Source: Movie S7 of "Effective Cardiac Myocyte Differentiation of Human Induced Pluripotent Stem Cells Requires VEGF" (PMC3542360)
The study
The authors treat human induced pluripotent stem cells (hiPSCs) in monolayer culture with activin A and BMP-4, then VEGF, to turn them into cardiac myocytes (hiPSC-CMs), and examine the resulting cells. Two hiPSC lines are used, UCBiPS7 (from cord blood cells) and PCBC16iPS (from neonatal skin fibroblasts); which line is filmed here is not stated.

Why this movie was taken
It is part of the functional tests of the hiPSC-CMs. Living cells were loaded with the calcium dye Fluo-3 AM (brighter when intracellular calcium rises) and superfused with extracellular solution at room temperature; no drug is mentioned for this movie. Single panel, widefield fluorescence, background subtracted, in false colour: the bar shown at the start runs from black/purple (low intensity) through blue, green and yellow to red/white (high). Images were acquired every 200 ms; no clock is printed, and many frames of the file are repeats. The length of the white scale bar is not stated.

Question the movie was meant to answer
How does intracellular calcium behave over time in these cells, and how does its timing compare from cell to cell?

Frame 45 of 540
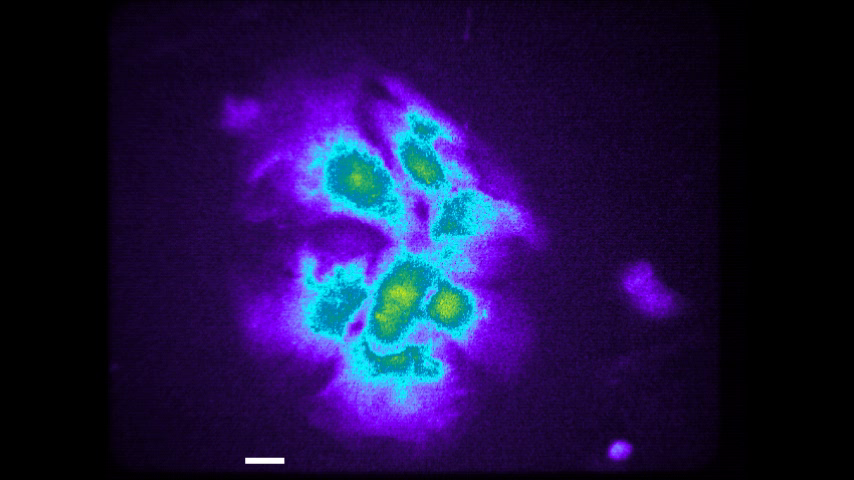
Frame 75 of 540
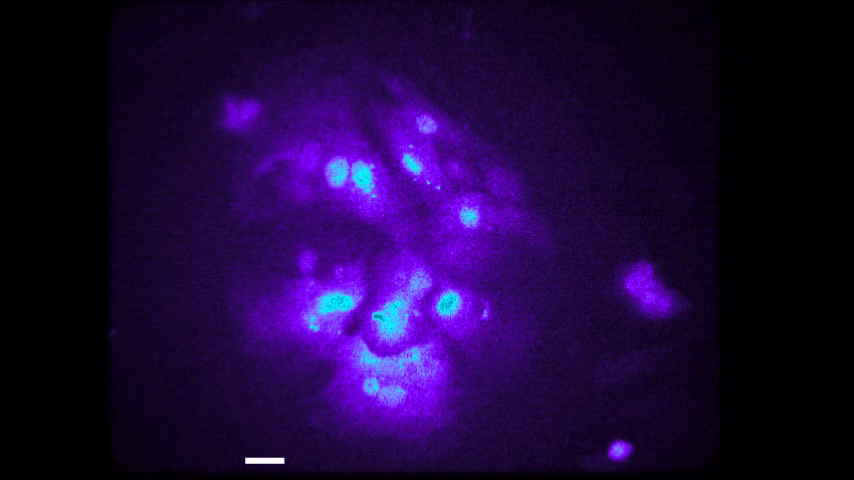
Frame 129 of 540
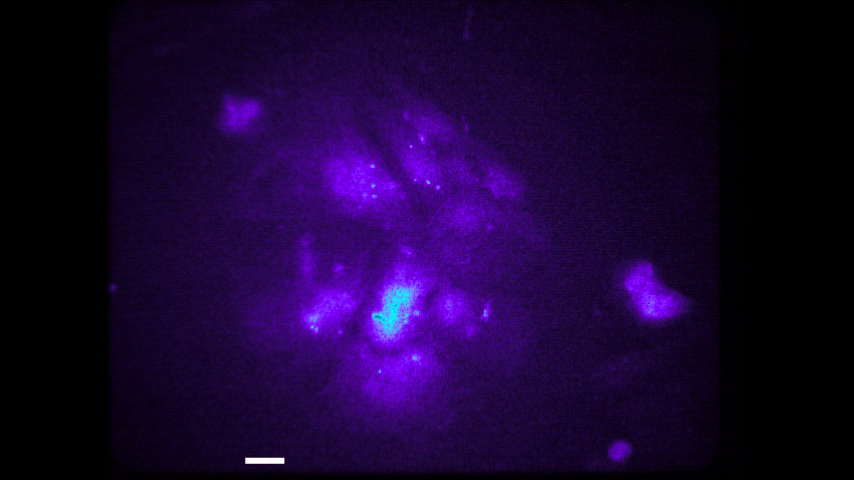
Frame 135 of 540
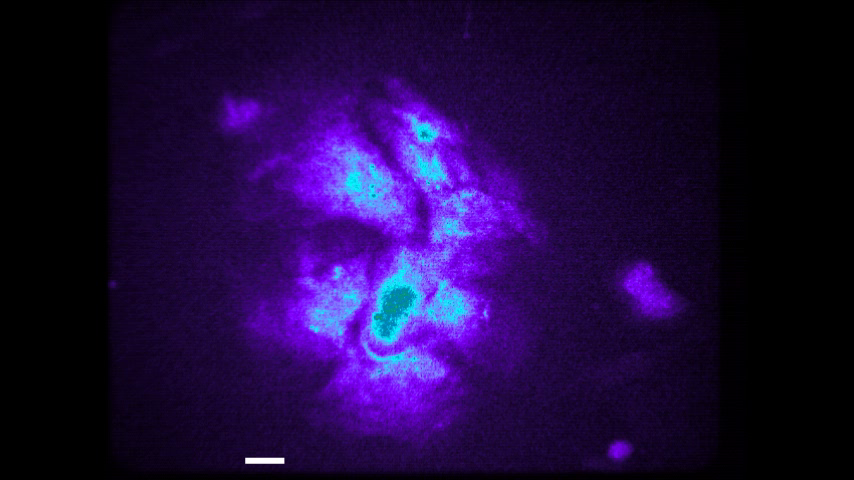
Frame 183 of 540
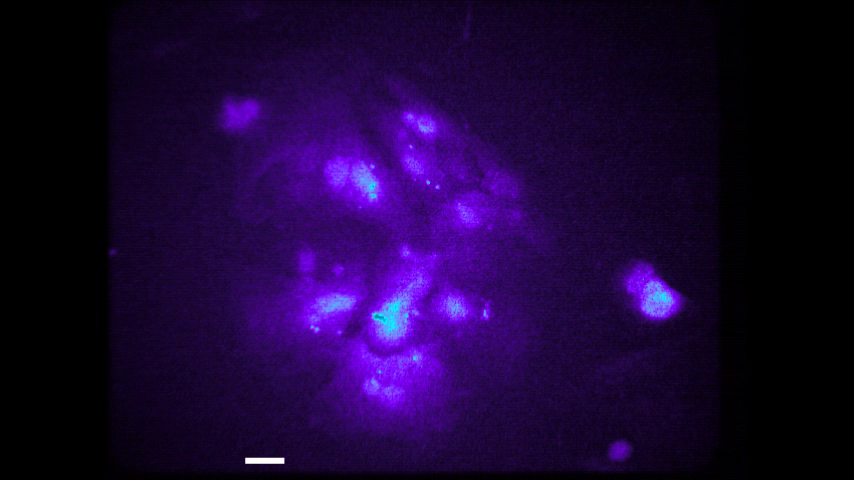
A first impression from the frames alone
Two touching myocytes alternate large and small calcium transients in opposite phase within the same shared beat. Seen: the rounder cell's transient is large and prolonged in beats 1, 3 and 5 (frames 62, 246, 460) and small and short in beats 2 and 4 (154, 353). The persistently bright cell does the reverse, and the sixth onset (537) fits the pattern. Other cells repeat closely. Known: alternans is usually described at fast rates, from incomplete recovery of release sites or stores. Here beats are about 3.0 to 3.6 s apart and the intervals do not themselves alternate, so rate and beat-to-beat interval are poor explanations. Inference: each cell has its own slow recovery memory and the two may have settled into opposite phase by chance or by influencing each other, for example through current across their junction during repolarisation. Only five complete beats were recorded.

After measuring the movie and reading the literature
Touching heart cells alternate strong beats in opposition
In one small cluster of stem-cell-derived human heart cells that fire together about every 3 seconds, one pair of touching cells took opposite turns at having the larger calcium pulse over six beats, while five other measured cells changed far less.

What cannot be tested comes first. There is one calcium movie, one pair and five complete beats plus the start of a sixth. No voltage, store load, uncoupling or rate change was recorded, so cause is inference.

The cluster fires together about every 3.2 s, and the authors conclude that its cells are coupled. Timing is shared; the size of the response is not. After inverting the false colour and removing repeats, the rounder cell has peak rises of 110, 80, 106, 77, 109 and the lower part of the bright cell beside it 51, 67, 47, 70, 39. Among all ten ways of splitting five beats, odd against even is the strongest in both cells and in none of the five comparison cells. Beat 6, not used to define the pattern and sampled at nearly the same phase as the odd beats, falls to 0.76 in the round cell and rises to 1.30 in the bright cell; the five others stay at 0.98-1.01. The map shows two patches of opposite sign meeting at the border.

Several results limit this. The bright cell's upper lobe alternates weakly and its areas are not strictly alternating; it may be a different cell. The comparison cells vary by 4-10% in peak and 13-23% in area, two alternate weakly in area, and beat 5 is shortened nearly everywhere. The round cell's image shifts slightly more in even beats (up to 0.7 px), but 1 px changes its value by at most 1.8 units, against about 30.

The simplest account is separate instability of calcium release in each cell with independently set phases. The round cell's rise already differs at the first sample, and diastolic levels in both cells are steady. Opposite phase would arise half the time by chance in two independent alternators, so it is no evidence of mutual influence, which remains open. Alternation in the bright cell deepens while the round cell's does not, a mild hint of independence from five beats. The intervals do not alternate, but slow rate is not excluded as a factor: the cells are immature, at room temperature, and some in this study have action potentials near 2 s (Figure 7).

The paper does not report this in the passages read, and Figures 5 and 7 do not plot it. Alternans in human iPSC myocytes, including during slow beating, is published after isoproterenol; a model has coupled cells trapped out of phase. What remains is a drug-free, spontaneous example in one human iPSC pair: a new case of a known kind.

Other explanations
1. Mutual influence of the two cells. About 20%; untested. For: the two strong alternators touch. Against: no reciprocal change in depth over five beats; no strong alternation in other neighbours.
2. Irregular fluctuation that resembles alternation over few beats. About 10%. Five random values alternate strictly about 27% of the time. Against: in B the two size groups are about 26 units apart and spread about 4 each; odd/even is the best of 10 splits in both cells; held-out beat 6 fits both.
3. Movement or focus. About 3%. B's small alternating shift (up to 0.7 px) is recorded above, but 1 px gives at most 1.8 units; normalised sharpness does not alternate in B (0.0185, 0.0172, 0.0186, 0.0198, 0.0192), and whole-region signal alternates. Sharpness in A is lower in even beats (0.0211, 0.0201, 0.0211, 0.0191, 0.0226), as expected if diffuse signal is added, though blur is not strictly excluded; a 3 px blur changes the A value by only 0.7.
4. Local release between beats emptying stores in alternate beats. About 4%. Flat diastolic traces in lower A and B argue against it, but events much shorter than 200 ms could be missed; upper A and H do show such events.
5. Sampling phase. About 2%. Beat 6 and the comparison cells argue against it.
6. Light spill. About 1%. It would copy phase, not reverse it.

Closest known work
Nearest opened: PMC11666346 (passages), Physiol Rep 2024. Same: calcium alternans in hiPSC-derived myocytes, seen within single cells; contraction alternans persists, weaker (small/large ratio 0.87), when ivabradine slows spontaneous beating to 12 per min. Differs: induced by isoproterenol; 5 of 5 regions alternate; no opposite-phase neighbours in the passages read.
PMC3877395 (passages), PLoS ONE Dec 2013. Same: opposite-phase calcium alternans between or within coupled cells under shared voltage, one cell of five trapped out of phase. Differs: simulation, rapid pacing (300 ms).
PMC4290493 (passages): calcium transients differ between adjacent mouse myocytes; only cites others on alternans.
PMC4710702 (passages): calcium synchronisation in iPS myocyte clusters; no hit for alternans.
PMC5655020, PMC3390356 (abstracts only): tissue-scale discordant alternans.
Aistrup 2006 was not available; from memory, it shows out-of-phase alternans between rat heart myocytes during fast pacing. That is a lead and limits novelty.
Left as new: an unstimulated human iPSC pair in opposite phase at about 3.2 s cycle.

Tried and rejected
Regular 6-frame holds, no splice. Sampling phase (beat 6). Alternating intervals (absent). Diastolic alternation (absent in B and lower A). Movement: a small alternating shift exists in B but is too small by more than tenfold per pixel. Normalised sharpness (no alternation in B). Colour-scale nonlinearity. Spill (wrong sign). A 561-tile scan found 44 strong tiles, nearly all in the pair plus isolated spots. Different onset order: two mid-rise samples show A and B rising together within what 200 ms allows; only beats 2 and 4 could be used, so order in odd beats is untested. Mechanical alternation in S6 (none). Two papers were not in the open collection.

